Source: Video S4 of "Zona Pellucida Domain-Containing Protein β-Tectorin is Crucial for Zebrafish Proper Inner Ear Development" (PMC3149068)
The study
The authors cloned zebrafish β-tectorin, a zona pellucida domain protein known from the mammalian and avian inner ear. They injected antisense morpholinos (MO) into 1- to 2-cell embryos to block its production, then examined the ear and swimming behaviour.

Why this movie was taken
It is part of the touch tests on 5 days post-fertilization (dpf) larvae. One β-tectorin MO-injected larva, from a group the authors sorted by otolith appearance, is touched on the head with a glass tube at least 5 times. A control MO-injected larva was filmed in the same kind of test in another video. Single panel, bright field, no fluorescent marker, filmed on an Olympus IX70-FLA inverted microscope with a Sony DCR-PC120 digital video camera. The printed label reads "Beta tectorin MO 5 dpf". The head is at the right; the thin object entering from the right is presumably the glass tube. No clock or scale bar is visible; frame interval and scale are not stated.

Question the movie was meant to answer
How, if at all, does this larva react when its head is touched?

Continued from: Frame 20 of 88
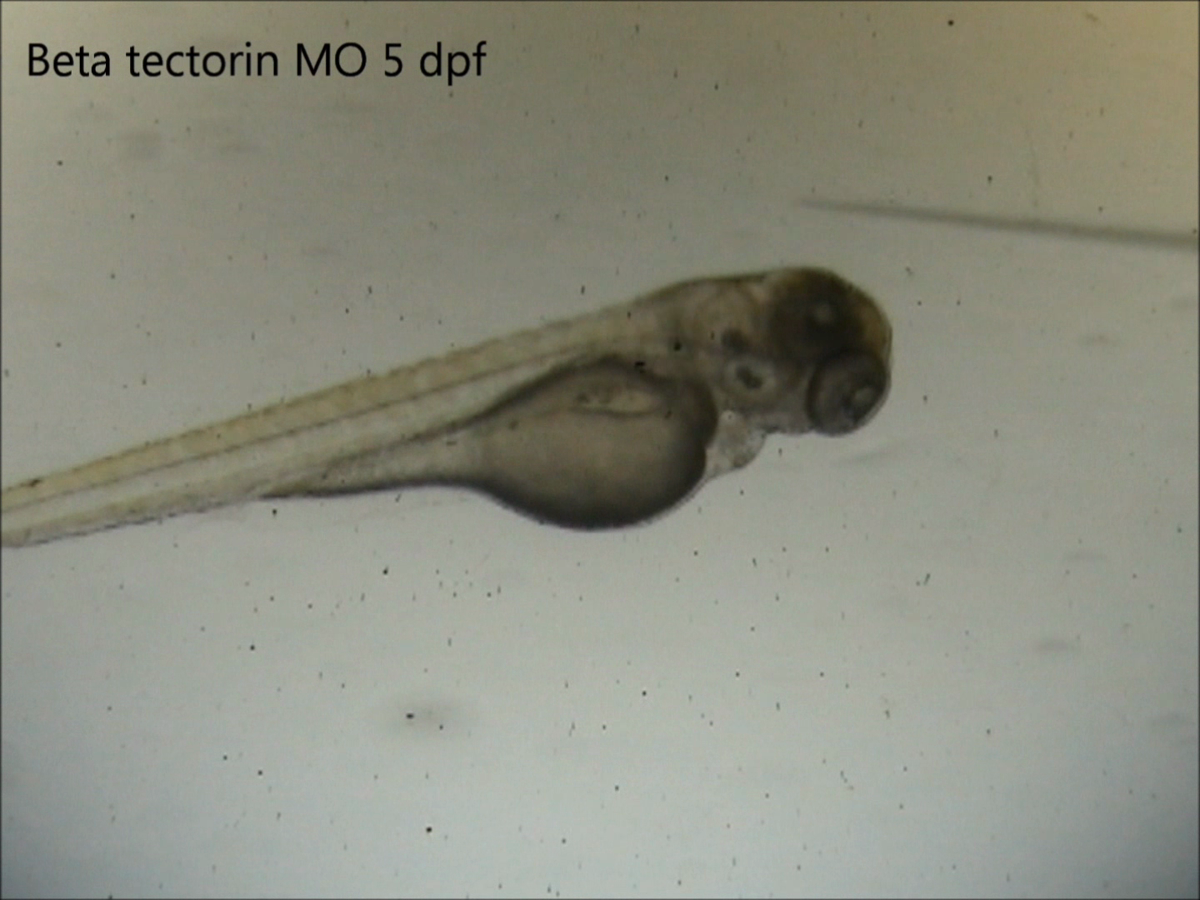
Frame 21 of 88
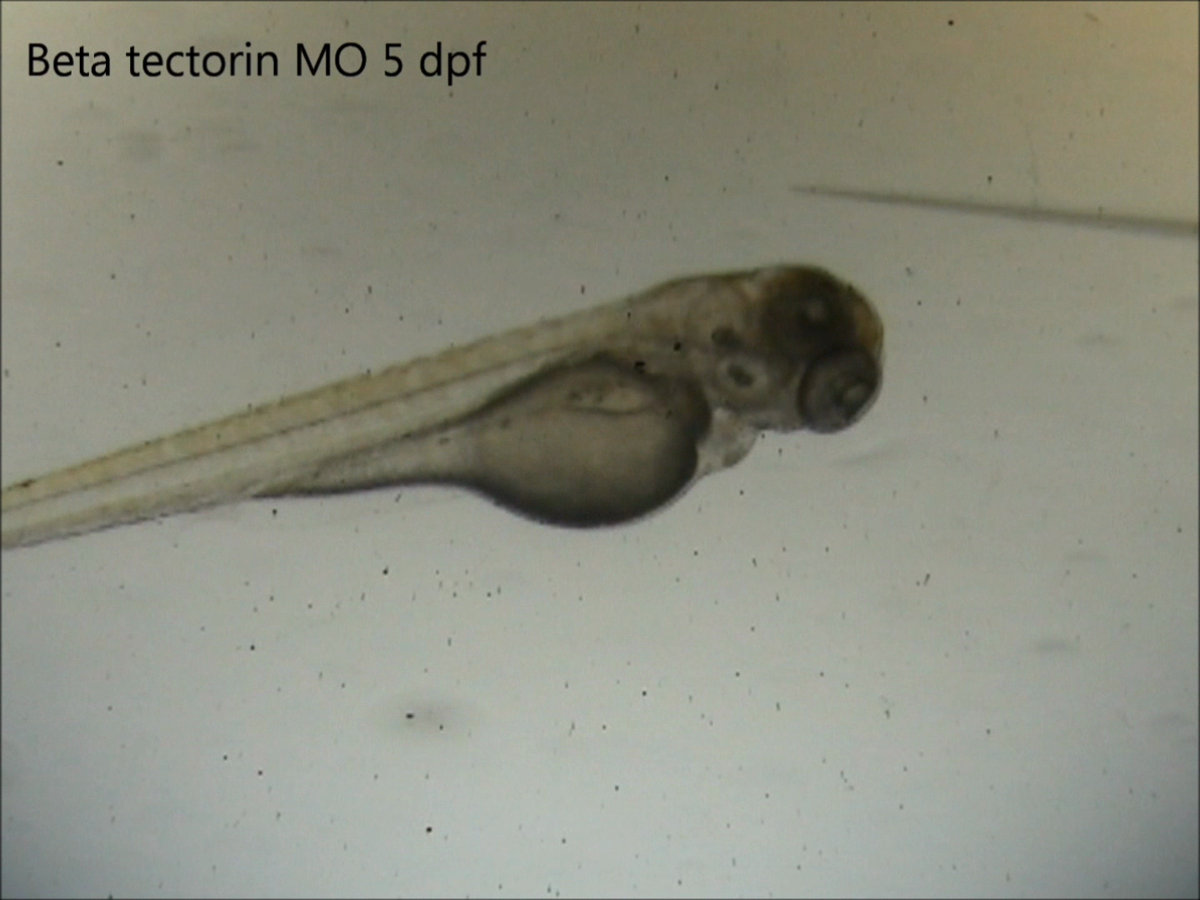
The larva remains without an escape after the tube has left: its head, heart region and yolk slip back tailward together, undoing the previous snoutward slip, and the trunk stays straight. The rear of the yolk and the far trunk shift by about the same amount, so the body again slides lengthwise as one piece. Residual water movement, or a rocking dish, probably carries it, since trunk muscle contracting on one side should curve the body, and swimming should push it snoutward.

The ear masses keep their positions relative to the eyes, giving no sign of a roll or righting response. The slide alone cannot show that the larva is loose, because it could be carried with the dish. Its earlier pivot under the tube is better evidence that it is not firmly stuck, so attachment is an unlikely reason for its failure to swim.

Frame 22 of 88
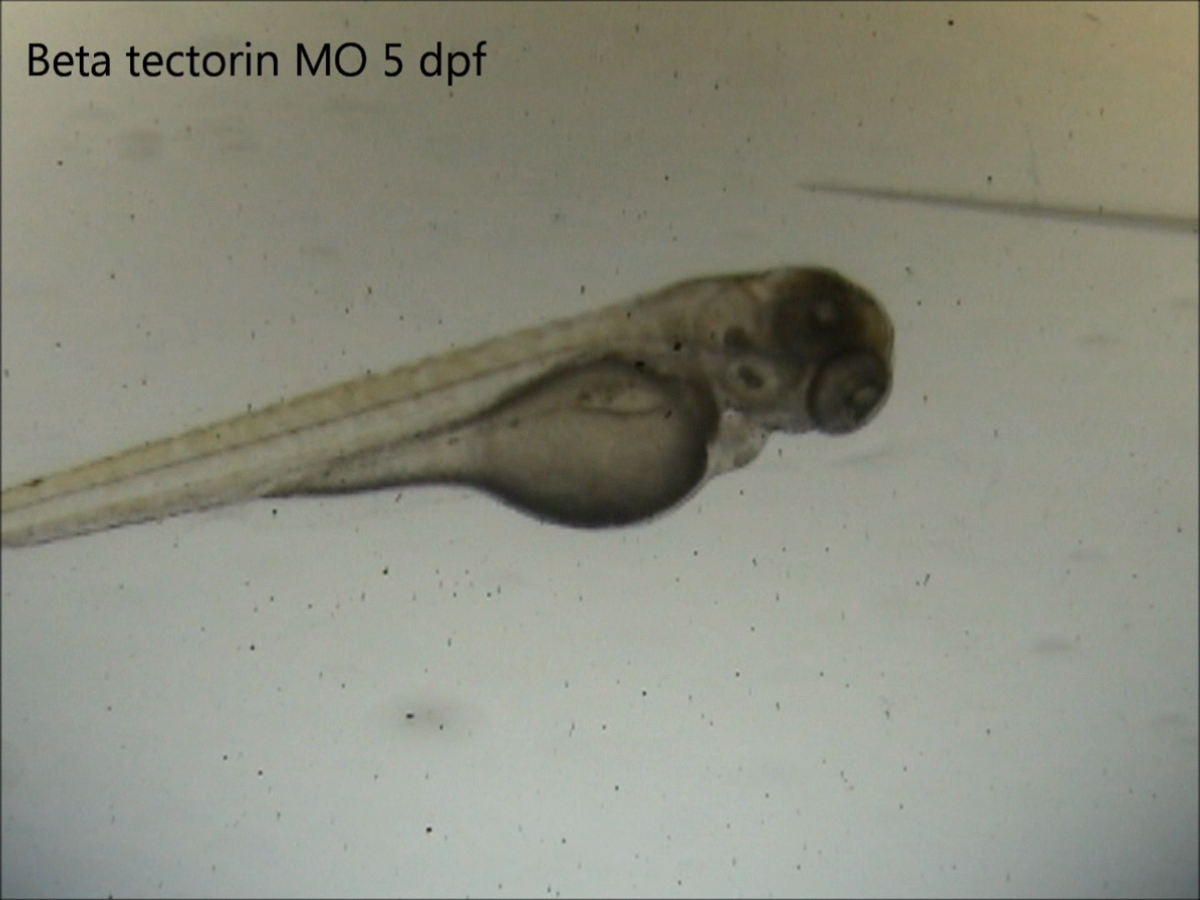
The larva still shows no escape. Its head, ears, heart region, yolk and far trunk slip back snoutward together, about reversing the last tailward slide, while the trunk stays straight. Snoutward movement is the direction swimming would take, so weak propulsion has to be considered, but swimming needs alternating muscle contraction along the two sides and no bend appears. The slide also simply reverses the one before it, frame by frame, as a rocking body would and a swimming one would not.

The tube, clear of the head, shifts the same way by a similar amount in this step, so displaced water or a small shift of the view could contribute. The fixed specks over the trunk and yolk cannot decide this: they keep their places while the larva slides beneath them, so they are not pigment cells and probably lie in the optics. The ear masses keep their positions relative to the eyes, giving no evidence of a balance response.

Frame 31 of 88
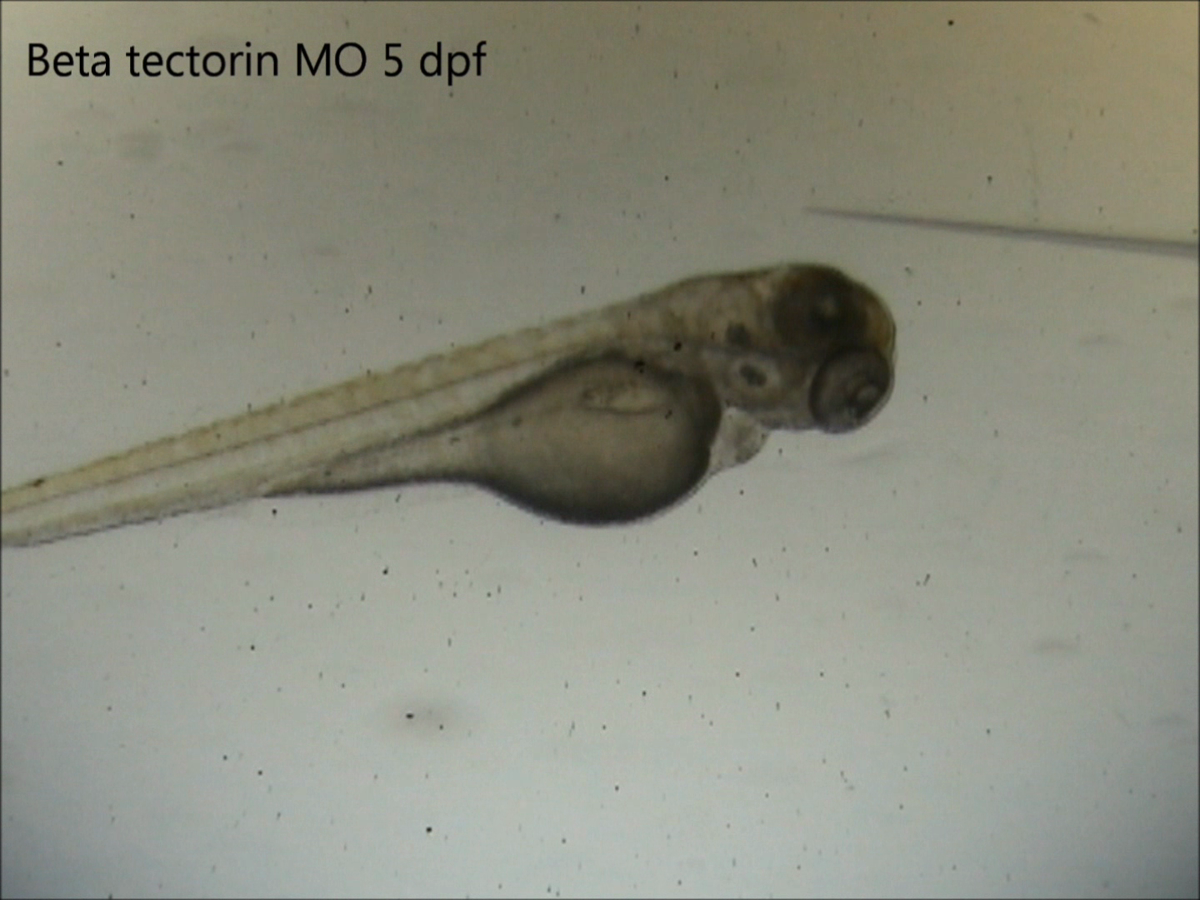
The larva's lengthwise rocking dies away and it comes to rest between touches, with no late escape and no swim bout. For the first few frames the whole body still slides back and forth, by about a tenth of an eye's width, then by less at each reversal, until it is essentially still. The tube, clear of the head, does not reverse with it, so image jitter is a poor explanation. A passive body settling with the water or the dish fits better, because the slides shrink steadily and the trunk never bends.

A leaf-shaped flap over the upper yolk, probably a pectoral fin, keeps its folded position on the body, so there is no visible fin stroke. Healthy larvae at this age often swim spontaneously in short bouts, but the unknown frame interval means this quiet stretch cannot by itself show a loss of spontaneous drive. The tube drops back toward the head without contact, and the larva does not react; such a slow, thin object may be too weak a stimulus for vision or the lateral line.

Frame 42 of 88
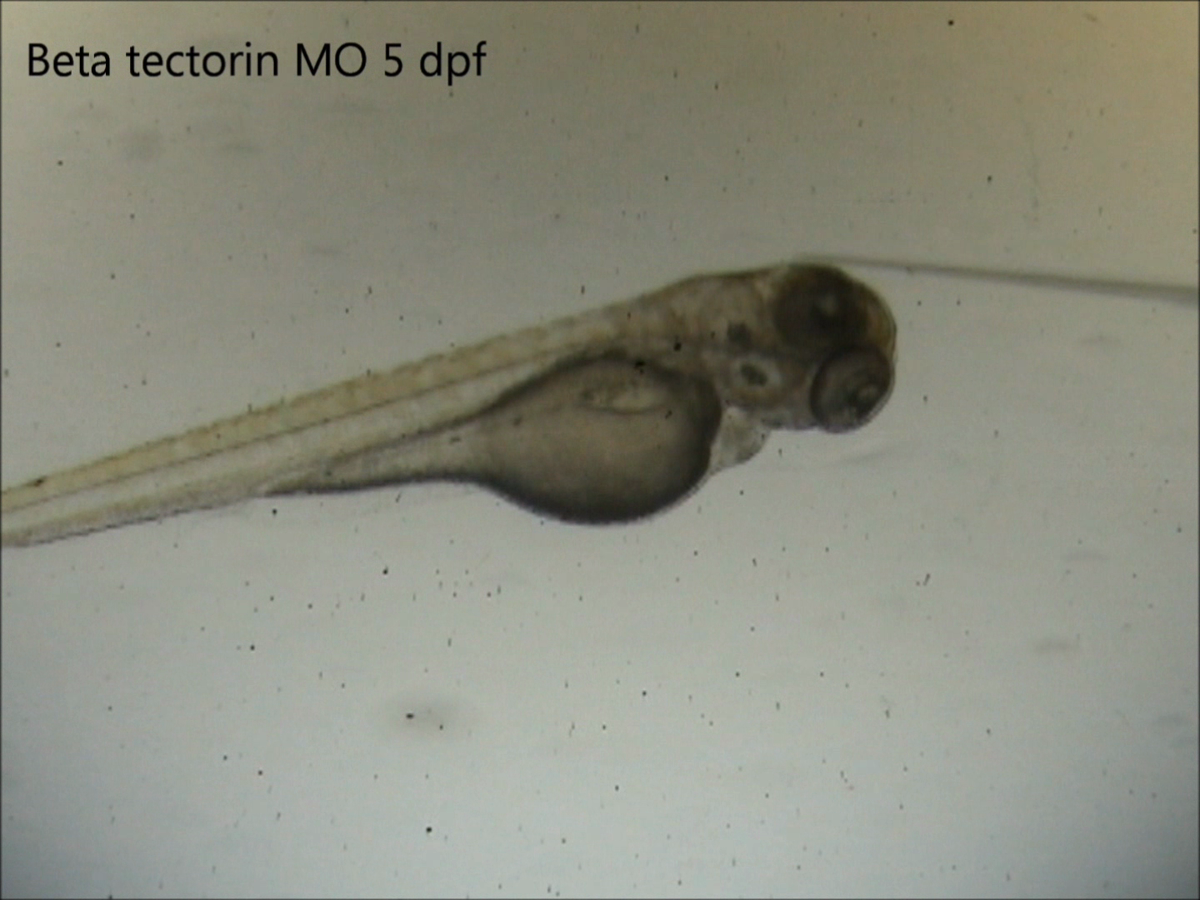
The larva's trunk motor system stays at rest as a new stimulus begins, but its heart is beating. With the body still, the dark core of the clear heart region between head and yolk changes size and shape from frame to frame, while the ear, eyes and yolk beside it do not. The animal is therefore alive with working heart muscle, so death cannot explain its silence, although poor health still could.

The tube hovers above the head, then drops over the last frames until its tip meets the top of the head beside the upper eye. The trunk stays straight, the pectoral fin stays folded, and no swim starts. The head is not visibly pushed aside, so the tube may be only grazing the skin or passing just above or below it. Silence here therefore says less than it did during the earlier press, when the head clearly yielded.

If the trigeminal endings are being deformed now, any escape should follow almost at once. The pause since the last touch may also have let any habituation fade, although the unknown frame interval leaves its length uncertain.

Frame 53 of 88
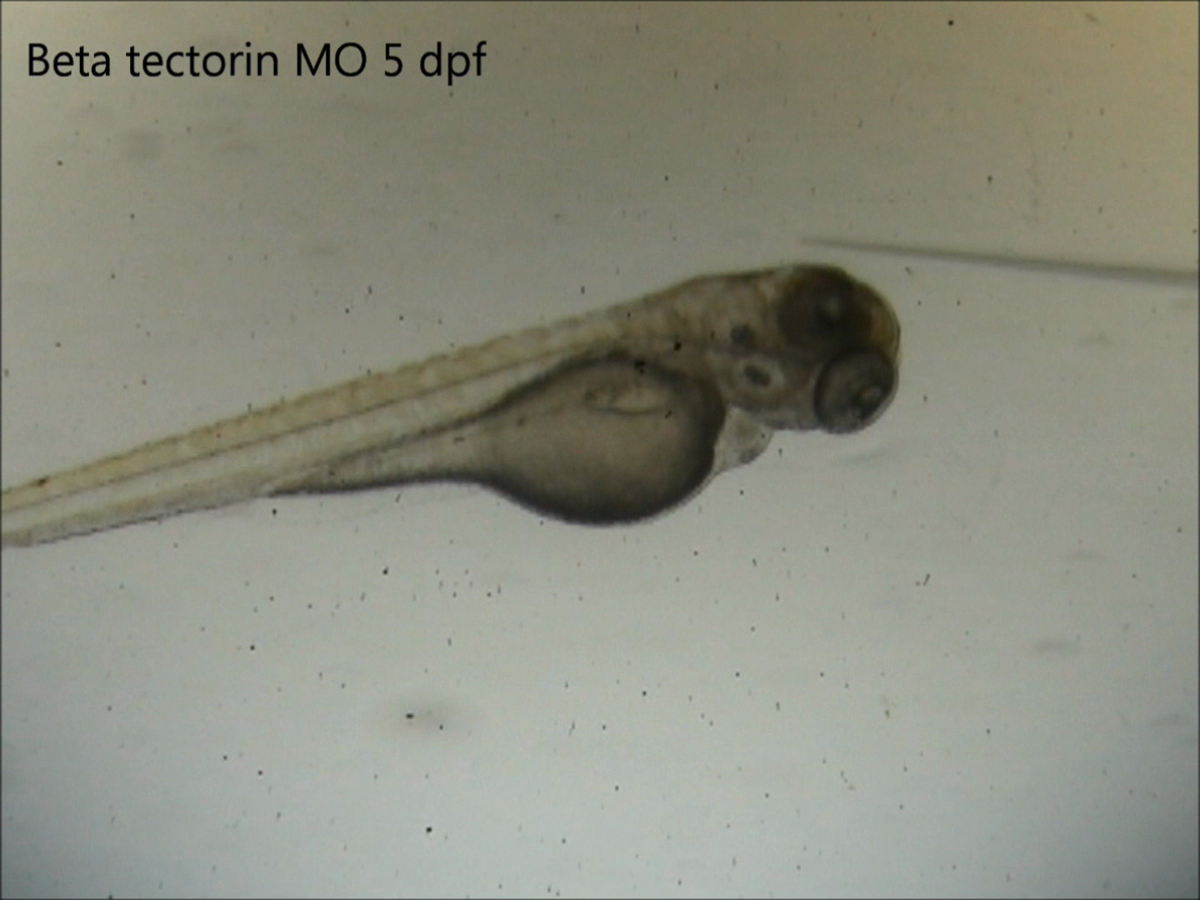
The larva's touch-escape circuit gives no visible output to a light but real press. The tube dips once and the head sinks with it by about a twentieth of an eye's width. The ear and front of the yolk follow by less, the far trunk scarcely sinks, and most of this is undone in the next frame as the tube rises. That graded yielding shows the skin was touched. The trunk stays straight, the pectoral fin stays folded, and no swim starts, either then or when the tube comes down again along the top of the head and lifts once more. On that second pass the head hardly yields, so it may be only a graze.

The larva edges slightly snoutward as one piece, a shift too small to separate from drag. In other work, repeated head stimulation can habituate larval escapes (PMC6449028), but this larva was silent from the first touches shown, so habituation would have to predate the movie. A persistent sensory, central or muscular failure, or poor health, fits better. An ear defect alone still explains the silence poorly.

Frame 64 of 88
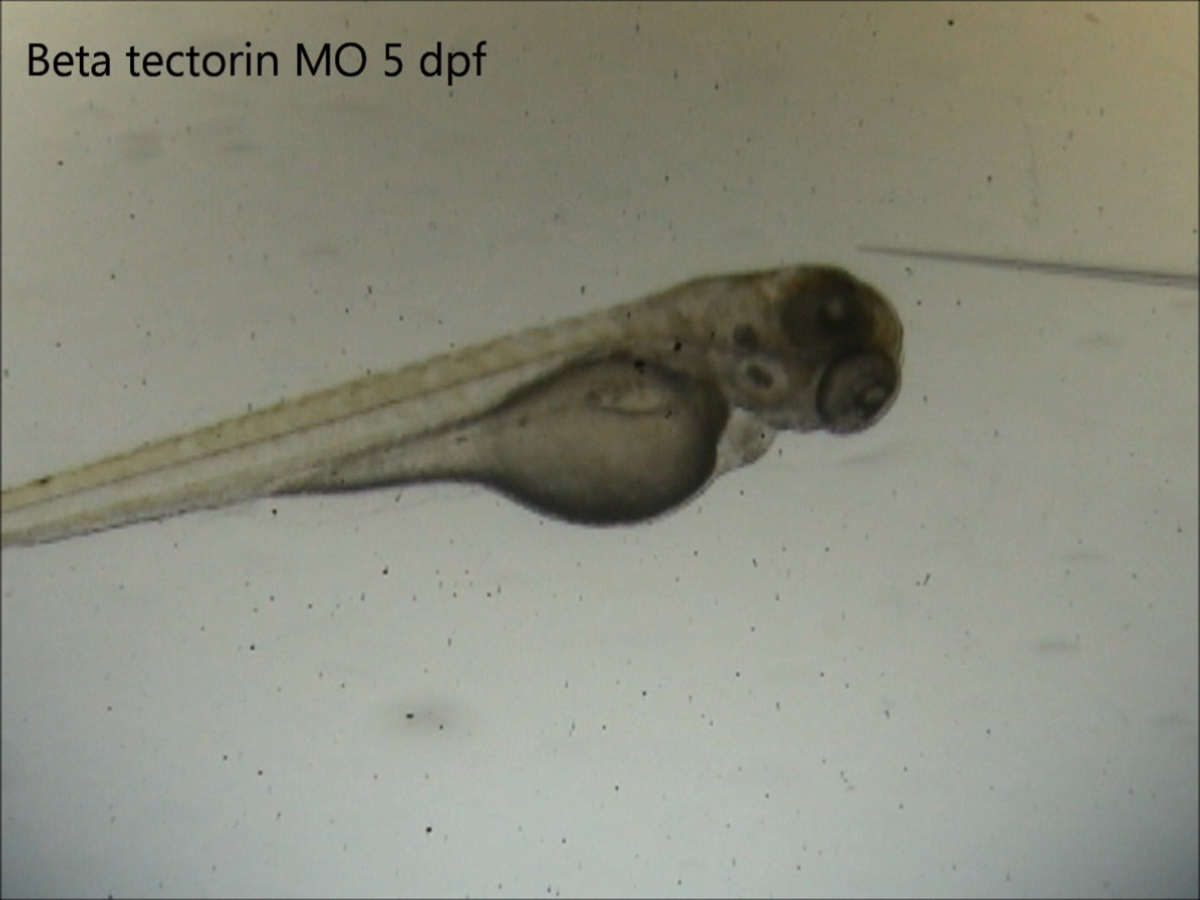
The larva's trunk motor system stays at rest between touches, while its heart keeps beating: the heart's dark core still changes from frame to frame beside unmoving ear and yolk. After the last lift the trunk remains straight, the pectoral fin stays folded and no delayed swim begins, so the recent contacts have not set off a slow or late response either. The whole larva ends very slightly snoutward of where it was, far trunk included, with no curvature or tail movement to suggest that muscle drove it.

The tube withdraws a little, then comes back down in front of the upper eye without reaching the skin, so this pause does not test the trigeminal endings again. The tube now looks sharper, which probably means it has moved closer to the larva's focal depth. During the last pass, when the head hardly yielded, it may have lain partly above or below the head and missed. The presses that visibly moved the head therefore remain the strongest evidence that a real touch failed to evoke escape.

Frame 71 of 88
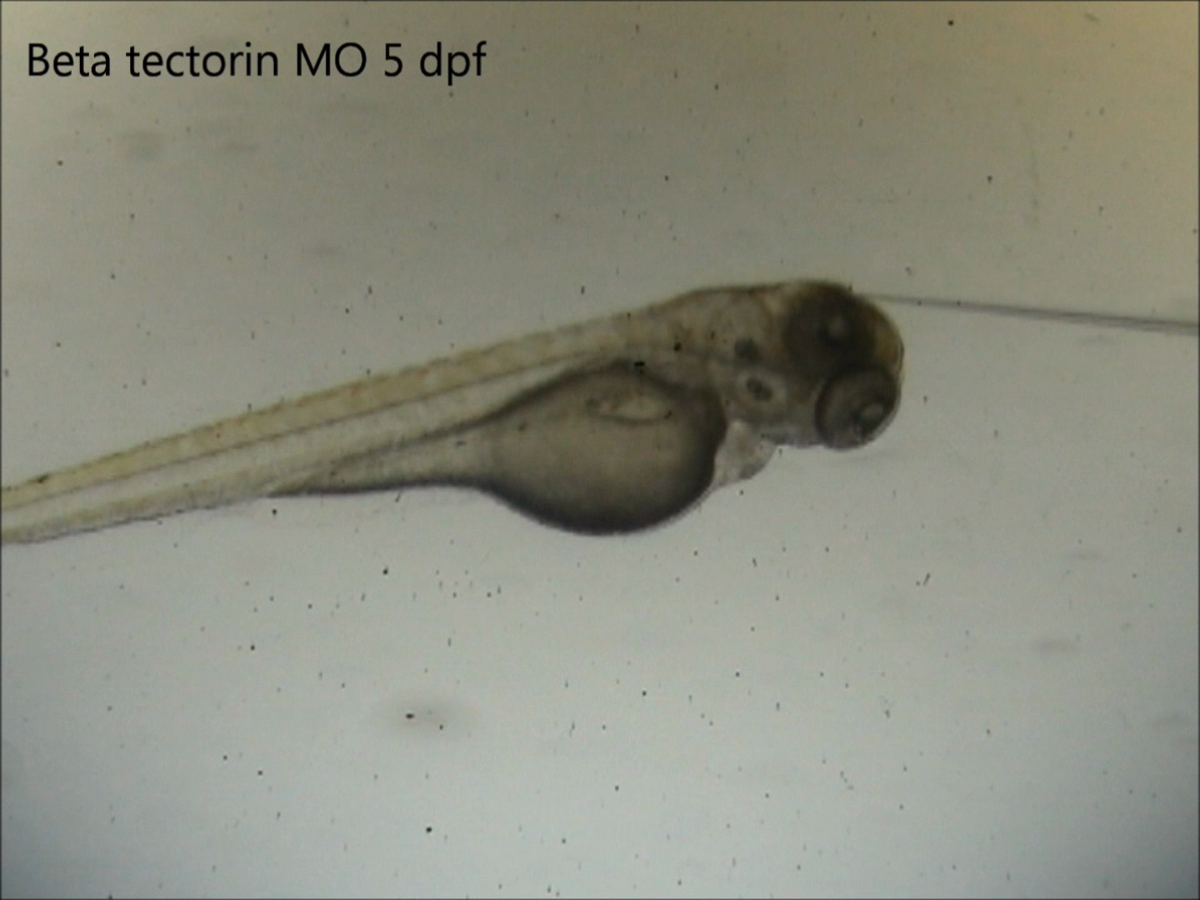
The larva's head gives way under a firm new touch, with no visible escape so far. Its body stays still as the tube comes down. Only when the tip meets the top of the head beside the upper eye does the head begin to sink, and most of the movement comes in the last frame as the tube keeps descending. The head drops by nearly a fifth of an eye's width, the front of the yolk by less, the rear of the yolk hardly at all, and the far trunk tips very slightly the other way. This gradient rules out image jitter. From head to yolk the drop shrinks about in proportion to the distance from a pivot behind the yolk, so the front of the body swings as a nearly stiff lever, by roughly one and a half degrees.

An escape would also turn the head away from the touch, so the first moments of a weak bend could look similar. However, the head only keeps pace with the tube, and there is no C-shaped bend or fin stroke. The skin is now almost certainly being deformed, making this a better test of the trigeminal endings than the recent possible graze. A response could still follow just after this frame.

